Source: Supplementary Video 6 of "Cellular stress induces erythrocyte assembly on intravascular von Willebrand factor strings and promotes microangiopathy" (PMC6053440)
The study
The authors stress human erythrocytes to trigger eryptosis (an apoptosis-like death with phosphatidylserine exposure), perfuse them through microfluidic channels, and ask whether and how they interact with von Willebrand factor (VWF), including ultra-large VWF fibres released by stimulated endothelial cells.

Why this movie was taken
It compares additives to the erythrocyte sample. All erythrocytes were pre-treated in hypertonic solution (850 mosm). Four panels: top left, no additive (co); top right, + Annexin V, a phosphatidylserine-binding protein; bottom left, + anti-Annexin V antibody; bottom right, + heparin. Imaging is label-free reflection interference contrast microscopy (RICM), greyscale, near the channel surface; in this paper's RICM movies erythrocytes appear as rings. The surface is described as endothelial-derived VWF; the exact endothelial cell type is not stated for this movie. Filming covers 60 s of real time, after 10 min of flow at 1.5 dyne/cm², at 5 frames per second (played at 15). The clock at top left is in seconds. Scale bars 20 µm.

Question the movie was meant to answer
How do the stressed erythrocytes behave at the surface under flow, and does this differ between the four conditions?

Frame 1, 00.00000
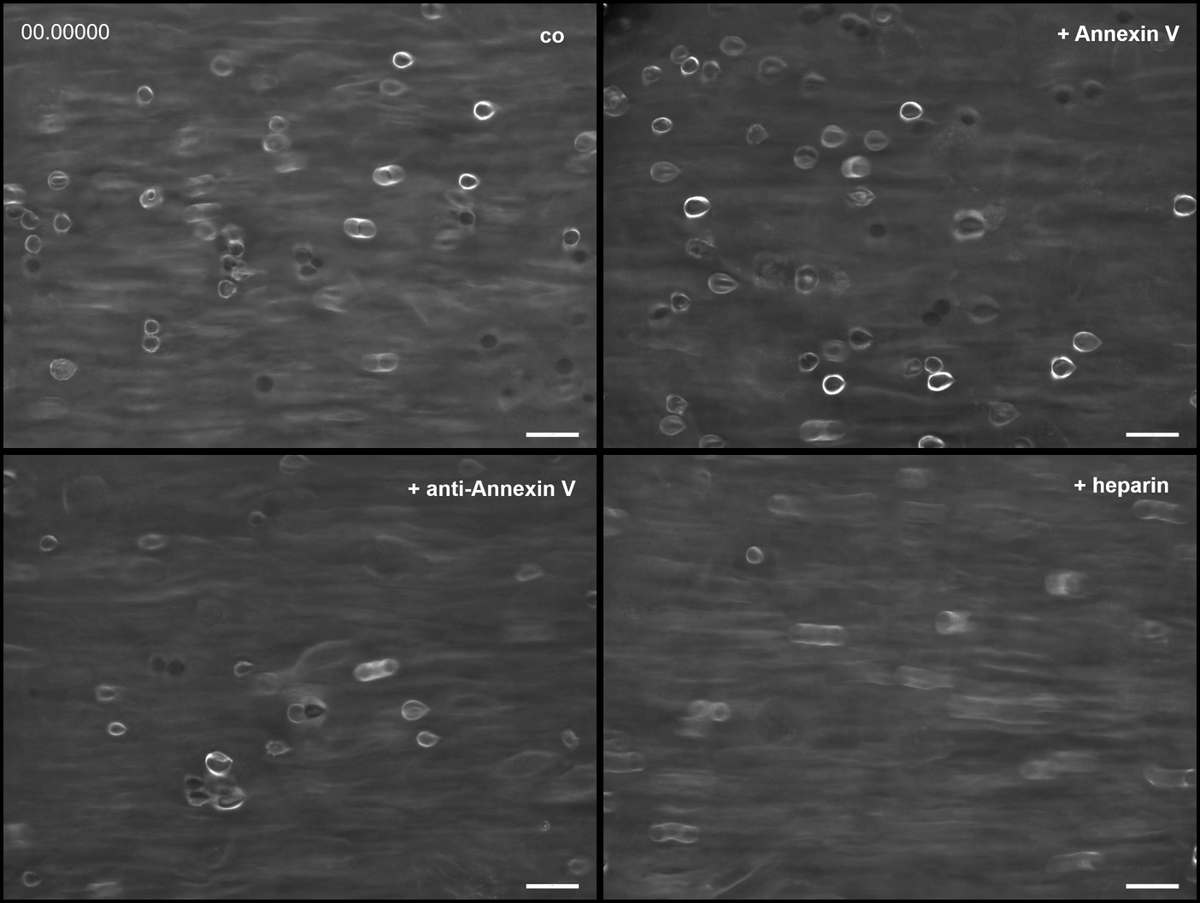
Erythrocytes driven toward eryptosis are flowing over a surface bearing endothelial-derived VWF, and by this first frame many already appear to be held there. A healthy erythrocyte keeps phosphatidylserine on its inner leaflet and normally slips past the vessel wall. In other work, hyperosmotic shock exposes the lipid and makes erythrocytes stick to endothelium, and masking it with Annexin V reduces that sticking (PMC3577872); calcium-loaded erythrocytes can also bind VWF without platelets (PMC5332109). Annexin V could therefore mask phosphatidylserine here, but it might instead link the lipid to VWF. The antibody would then test whatever Annexin V is already present. Heparin, which binds the VWF A1 domain (PMC7367192), could block the VWF side.

After ten minutes of flow, roughly 25–30 cells look held in the control, about 45 with Annexin V and about 20 with the antibody, some in a small cluster. Several are drawn into teardrops with their tips along the flow axis, which suggests a point attachment under drag. With heparin, nearly all cells are smeared along the flow, so they were travelling, and only one complete sharp ring is clearly held. Annexin V has not emptied the surface, but one frame cannot separate firm adhesion from slow rolling, and the VWF is unlabelled.

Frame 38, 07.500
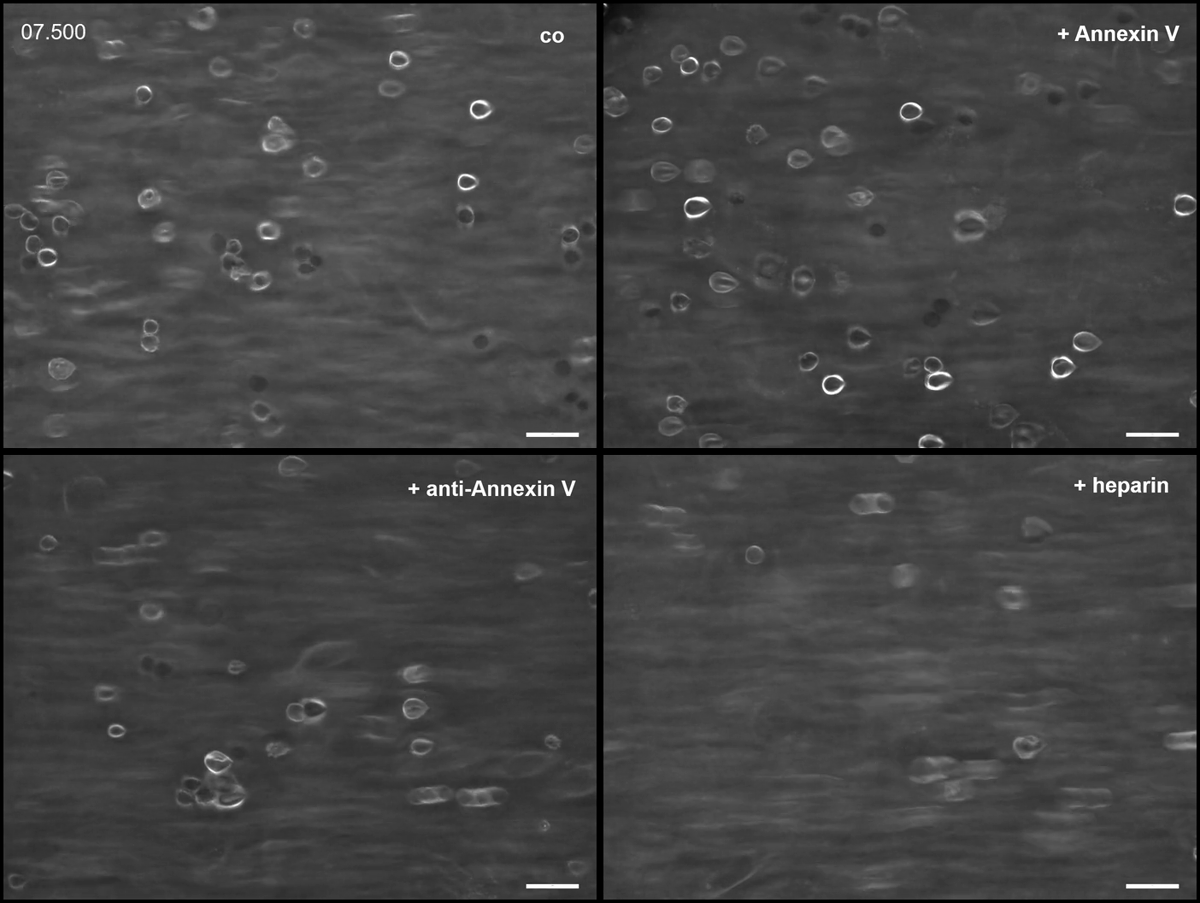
The erythrocytes at the surface are mostly firmly held rather than rolling. In the control, Annexin V and antibody panels, many of the same cells keep their places for 7.5 s while others stream past. Capture is still going on: a control cell stops after about 1.2 s and is still there at the end, and an antibody-panel cell is held from about 3.6 s. A few cells also leave, so some bonds probably break under drag. Several teardrops creep a micron or more away from their pointed ends, suggesting tethers at the upstream tip that slowly slip or stretch.

With heparin, one ring stays throughout, but it is not the only contact. At two other spots cells stop in succession: one holds a teardrop from about 3.6 to 5.3 s and has another cell by 6.9 s, and the second holds cells around 2.2–2.8 s and from about 5.7 s. Such repeated capture suggests small patches where accessible VWF survives, though VWF is unlabelled. Elsewhere cells still come near the wall, so lack of supply cannot explain the sparse adhesion. This fits heparin blocking VWF's A1 domain, although its charge could also act elsewhere. Annexin V has not released most of the cells, so phosphatidylserine masking is incomplete, other contacts hold them, or Annexin V itself helps bind.

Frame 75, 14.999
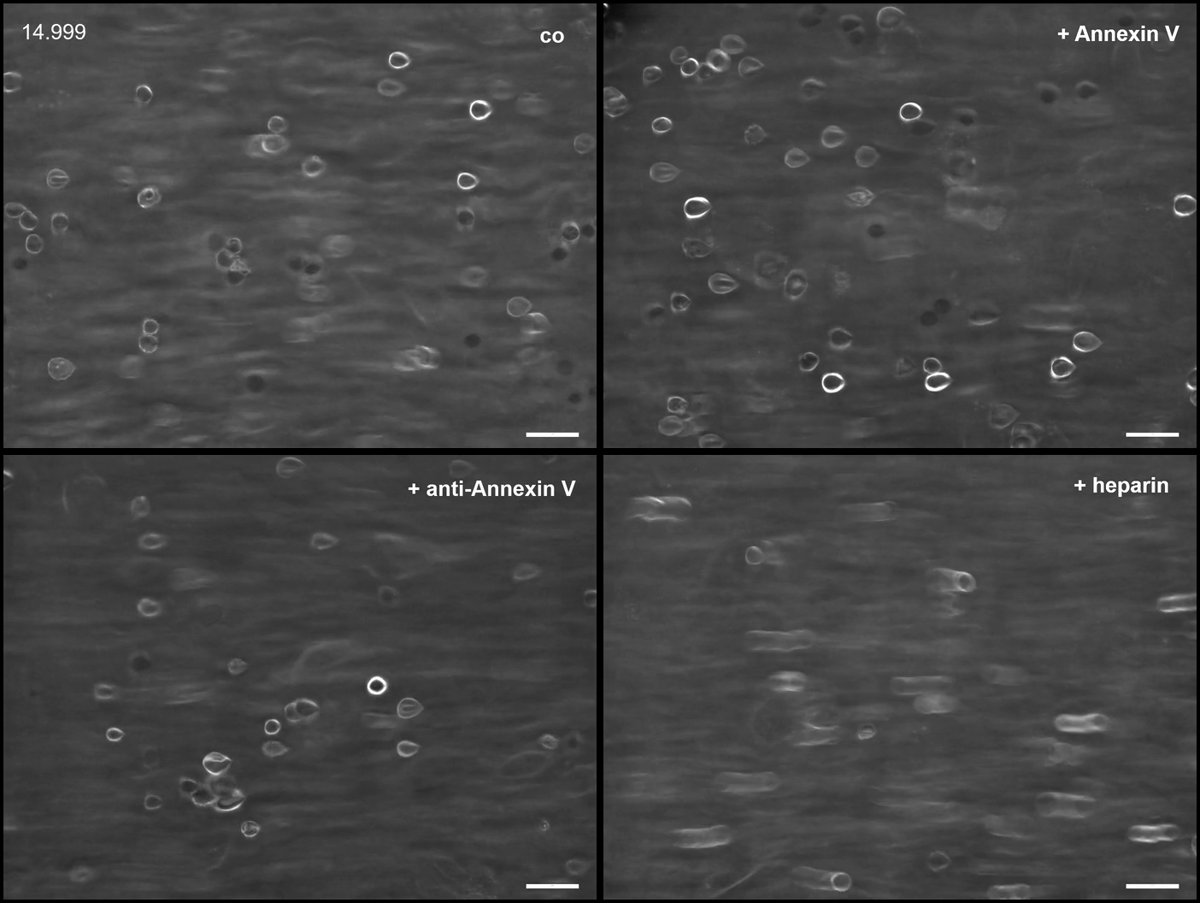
Adhesion at the surface is a slow exchange, with a stable core of cells and a minority that arrive, slip or let go. In the control, Annexin V and antibody panels, most firmly held erythrocytes keep their places through another 7.5 s. Some control cells have gone, while the antibody panel gains at least two arrested cells, held from roughly 9 to 10 s onward. Several teardrops in the Annexin V and antibody panels have shifted 4–7 µm away from their pointed ends, more than earlier. Drag is probably lengthening membrane or VWF tethers, or making bonds break and re-form downstream; with VWF unlabelled, these look alike.

With heparin, the original ring stays, and the cell caught just before 7 s at one of the two recurrent spots is held for about 4.5 s in all before it goes near 11.4 s. Other cells stop for a few tenths of a second at the second spot, around 11 and 12–13 s, and one is there again at the end. Contacts still form, but in few places, and they rarely last. That fits fewer available binding sites, probably on VWF. Annexin V still shows no comparable effect.

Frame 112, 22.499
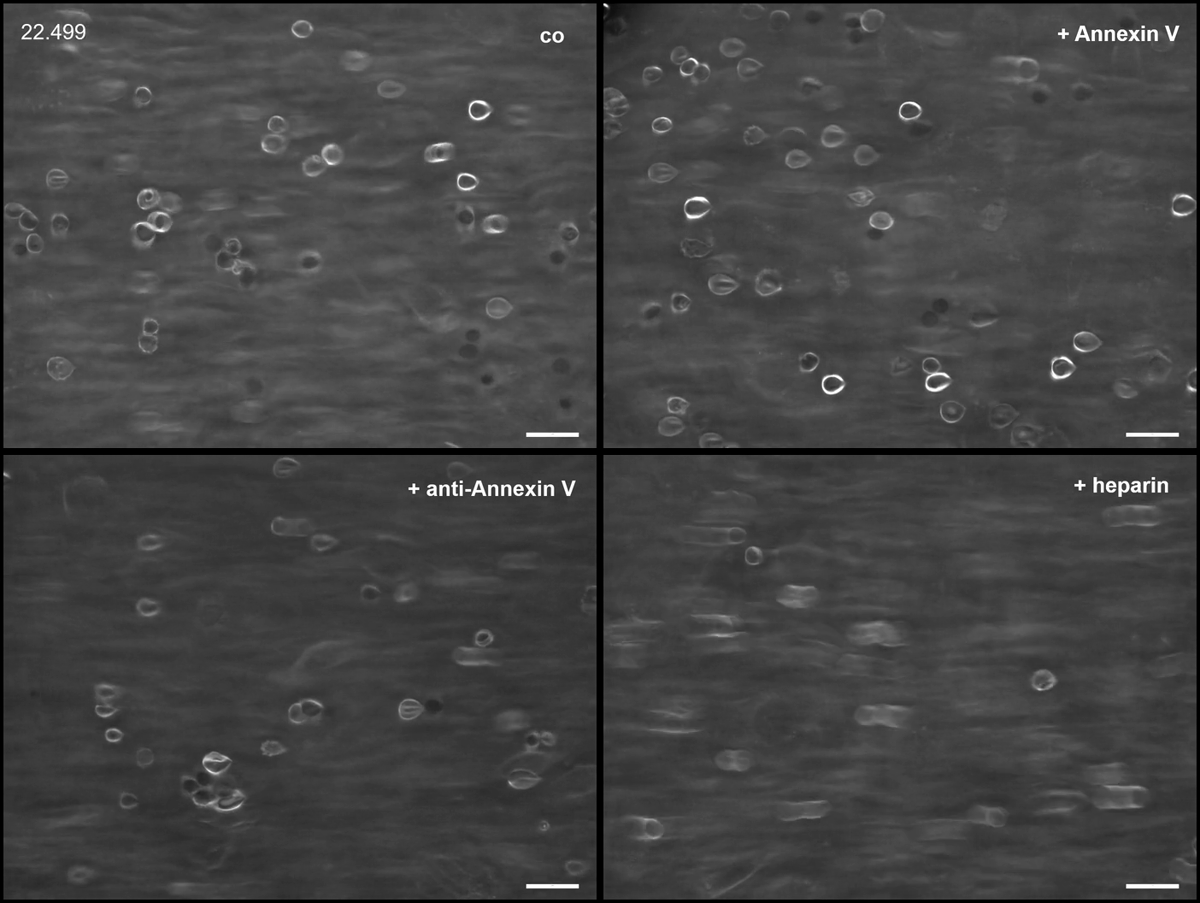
Even strong-looking adhesions in this system can end, while new cells keep arresting. In the antibody panel, a sharp round ring with no tail holds until at least 20 s and is gone by 21.3 s, and a neighbour is gone by the end; its bonds probably failed together, though neither release was caught in progress. Meanwhile two cells settle there by 20 s, one creeping slowly downstream. In the Annexin V panel a new erythrocyte arrests by about 18.6 s and stays, so Annexin V does not prevent fresh capture. Another slides roughly 10 µm and becomes a teardrop, consistent with a tether extending or contacts re-forming under drag. The control also exchanges cells; several of its newest rings may only be pausing.

With heparin, the long-held ring remains. At one of the recurrent spots a bright ring is caught at about 19.3 s, holds for 1.6 s and is gone by 21.1 s; other cells there and elsewhere stay only a few tenths of a second. Heparin therefore seems to hinder lasting adhesion more than approach, as expected if it occupies most binding sites, probably on VWF, and leaves a few patches open.

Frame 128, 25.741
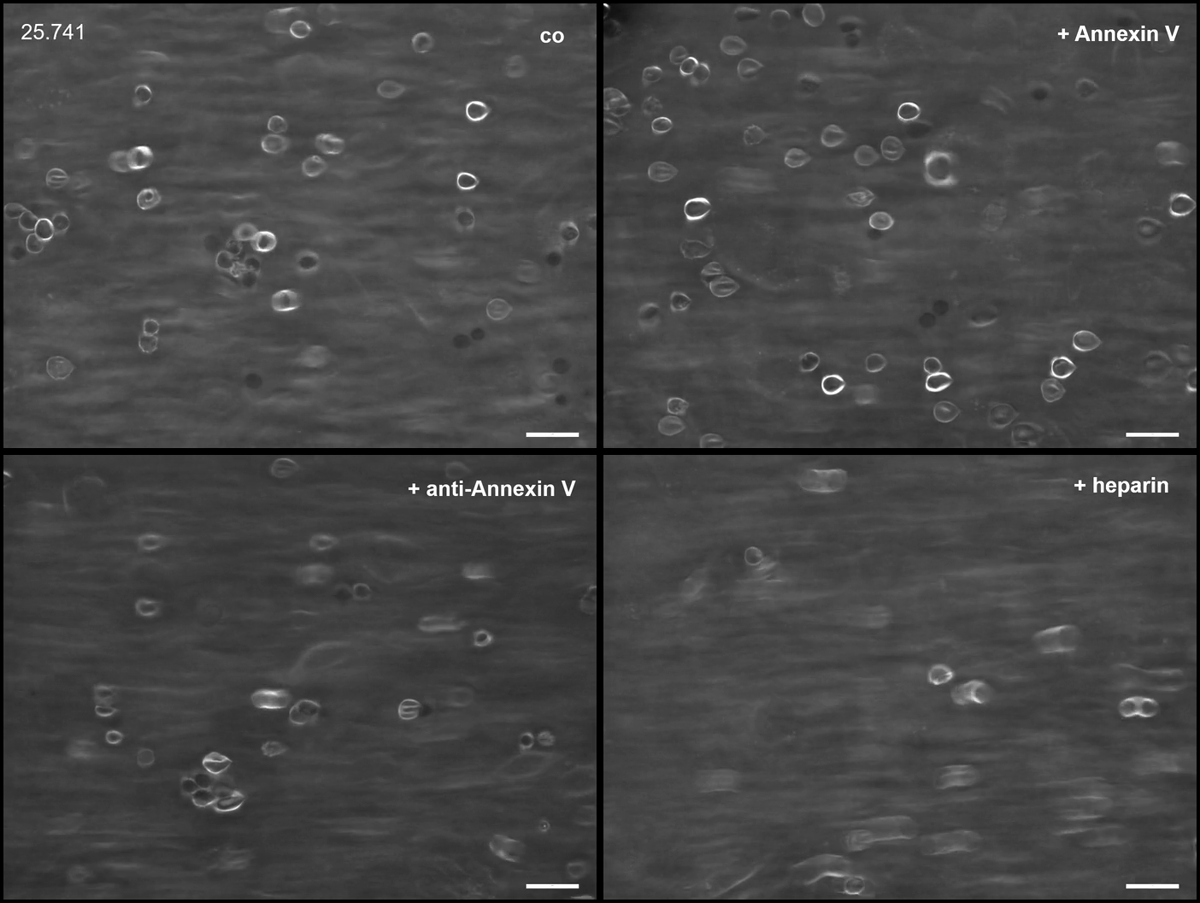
Between free flow and firm arrest, these erythrocytes also move slowly along the surface. In the control, at least two cells advance downstream at roughly 30 µm/s, far slower than their smeared neighbours, and another slows over about 2.5 s and comes nearly to rest among held cells. Some of the control's apparent exchange was therefore probably slow rolling or sliding, a correction to my earlier reading.

With heparin, what looks like one cell advances about 35–40 µm in about 3 s, mostly in jumps of about 7–15 µm, creeping or nearly still for half a second to a second between them. Bonds are probably forming and breaking one after another, as when platelets translocate on VWF in other work. A second cell is drawn into a teardrop at one of the recurrent spots from about 24.3 to 25.3 s and fades by 25.5 s, so brief holding remains possible there, while the long-held ring stays.

In the Annexin V panel, two more cells have arrested by about 24 s and stay, so capture continues there. The antibody panel mostly keeps its core.

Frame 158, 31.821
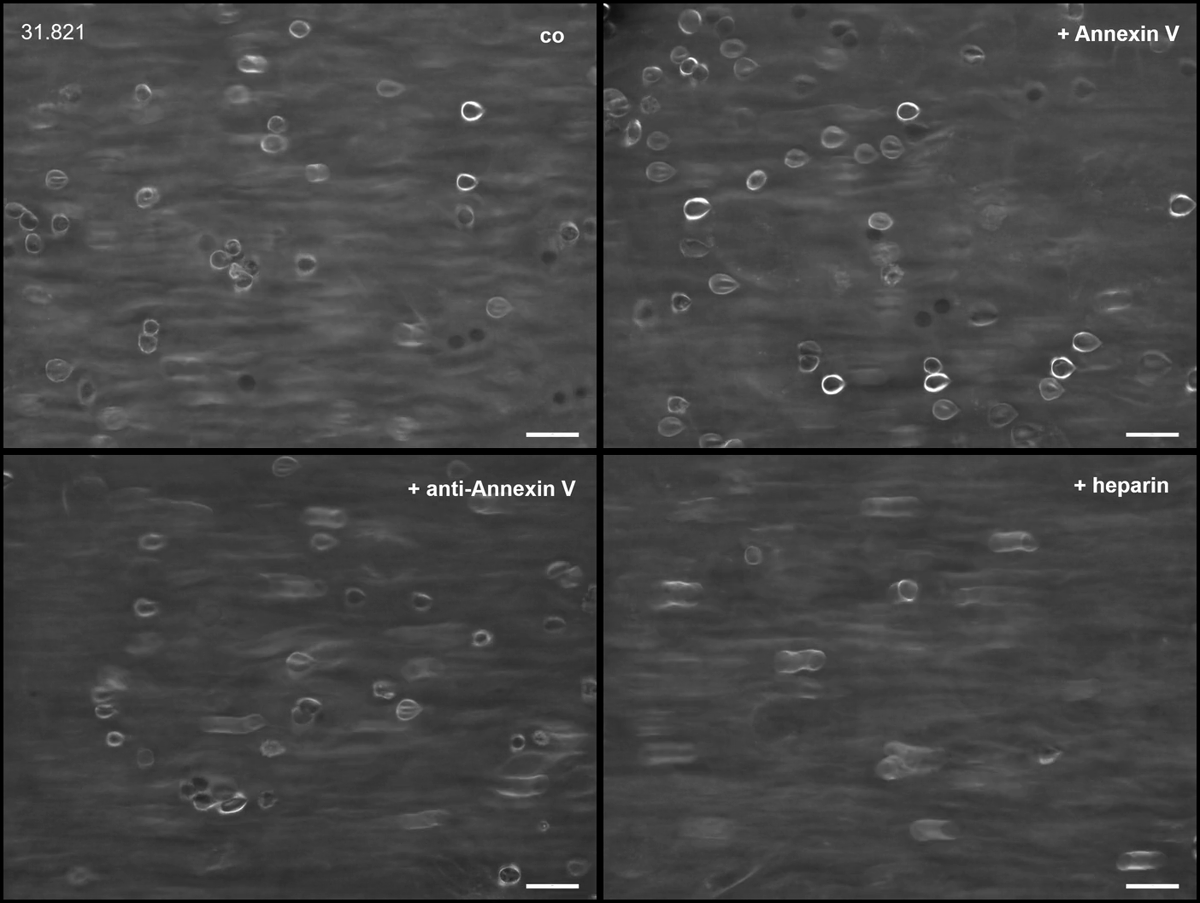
The surface keeps exchanging cells around its stable core, and heparin again shortens attachment without abolishing it. With heparin, a second erythrocyte is held from about 27.8 to 29.8 s, creeping roughly 3 µm downstream, and is gone a second later, while the long-held ring remains. A few bonds probably form, slip and fail before enough accumulate, as expected if heparin leaves few VWF sites free.

Capture continues in the other panels. With the antibody, one cell is held from about 27.8 s and two more from roughly 30 s, while a teardrop leaves the cluster between 27.8 and 28.8 s. With Annexin V, one cell settles by about 29.8 s and stays, but several others leave, so its population is turning over rather than frozen. In the control, most core cells persist, and one strongly held cell has slipped about 2 µm downstream. Several conspicuous rings have gone; they were probably rolling cells rather than ruptured adhesions.

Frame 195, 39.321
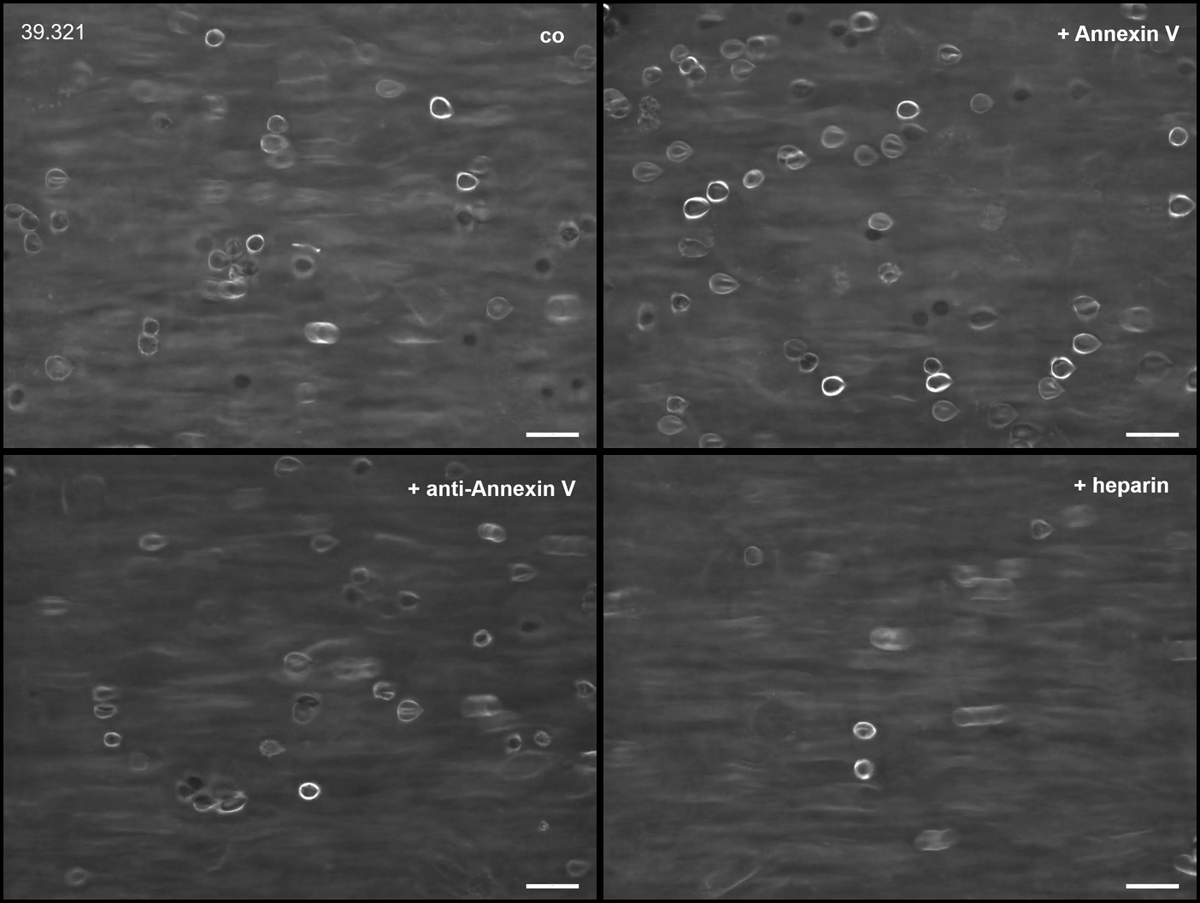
Firm adhesion gives way in stages here. In the control, one of the strongest-held erythrocytes creeps about 4 µm downstream over 6 s, then slides roughly 8 µm in under a second from about 39 s, while a close neighbour stays put. A cell that stopped beside the central cluster by 35.7 s does much the same. Because the neighbour did not move, a general surge in flow is unlikely; each cell is probably losing tethers until the rest slip or peel, though it may rebind downstream.

With the antibody, a cell held by 33.0 s creeps about 3 µm, then stays fixed, as if bonds accumulated; another slides about 8 µm and is gone by 36.9 s. With Annexin V, an erythrocyte settles beside a held teardrop by 38.1 s and remains. It fills a gap in an oblique row of about eight held cells, roughly 100 µm long and 20° off the flow axis. They may share a VWF fibre or an endothelial edge, which cannot be told apart without a VWF label.

With heparin, a pointed cell holds for at least 5 s at one of the recurrent spots and is gone by 38.1 s, when another is newly held elsewhere. Heparin therefore limits lasting adhesion without abolishing it.

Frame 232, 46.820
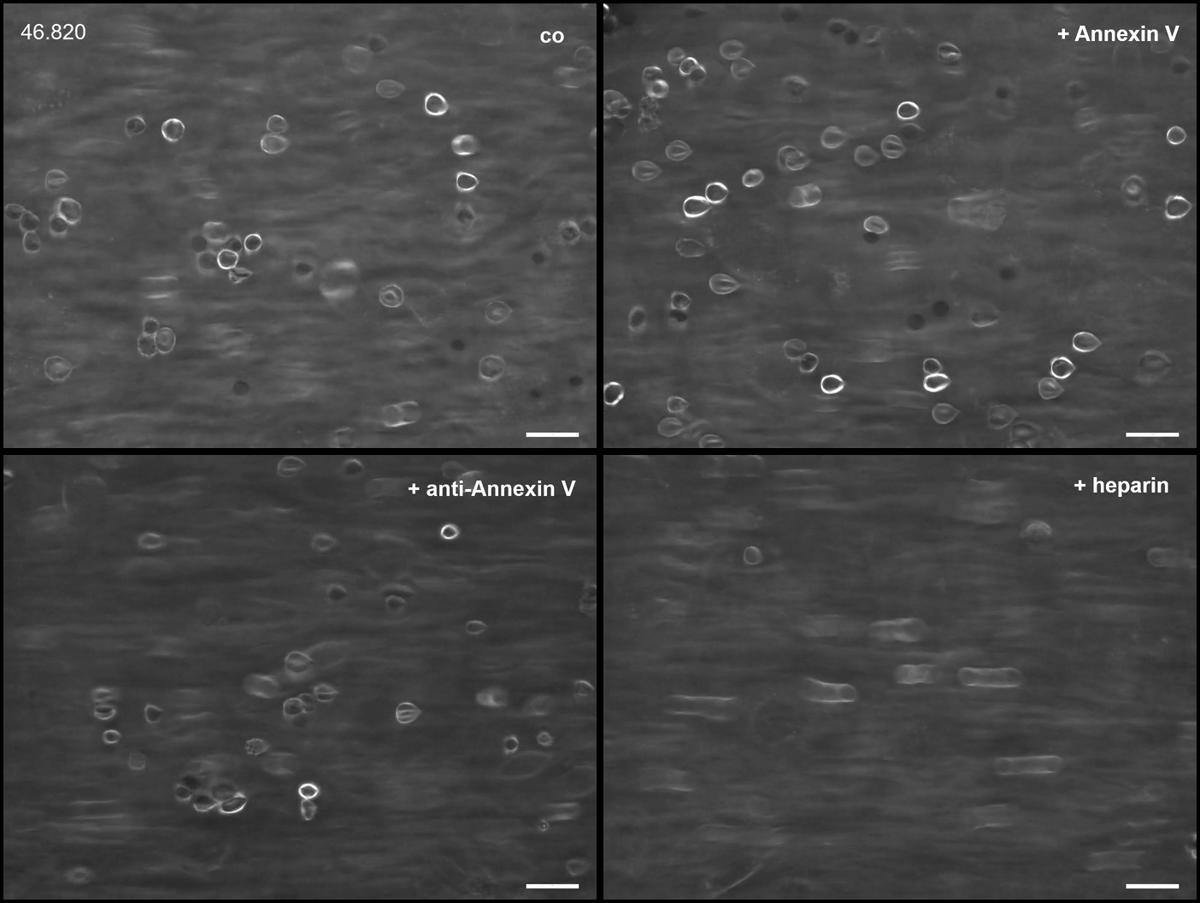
Gradual slip followed by a sudden slide now appears in the antibody panel too, so it looks like a general way these attachments weaken. One erythrocyte held there by 40.5 s creeps about 3 µm in 5 s, then shifts roughly 8 µm downstream in the last 1.2 s and is still sharp, so it has probably traded old bonds for new ones. The control supports this: its strongly held cell stops again by about 39.7 s and then creeps only about 1 µm in 7 s, so the slide ended in firm rebinding.

With heparin, the sharply outlined cell first seen in the last interval stays fixed without visible creep, about 8 s in all, and is lost at about 45.3 s, just as the streaks of passing cells tilt in that panel. A flow disturbance may have dislodged it, and too few tethers for stepwise failure is another explanation. A fainter ring persists throughout.

In the control, an erythrocyte creeps about 14 µm in 2.4 s past a firmly held neighbour into the central cluster, and another has been held since about 44.4 s. With Annexin V, the brightest held cells scarcely move, so adhesion still withstands that treatment.

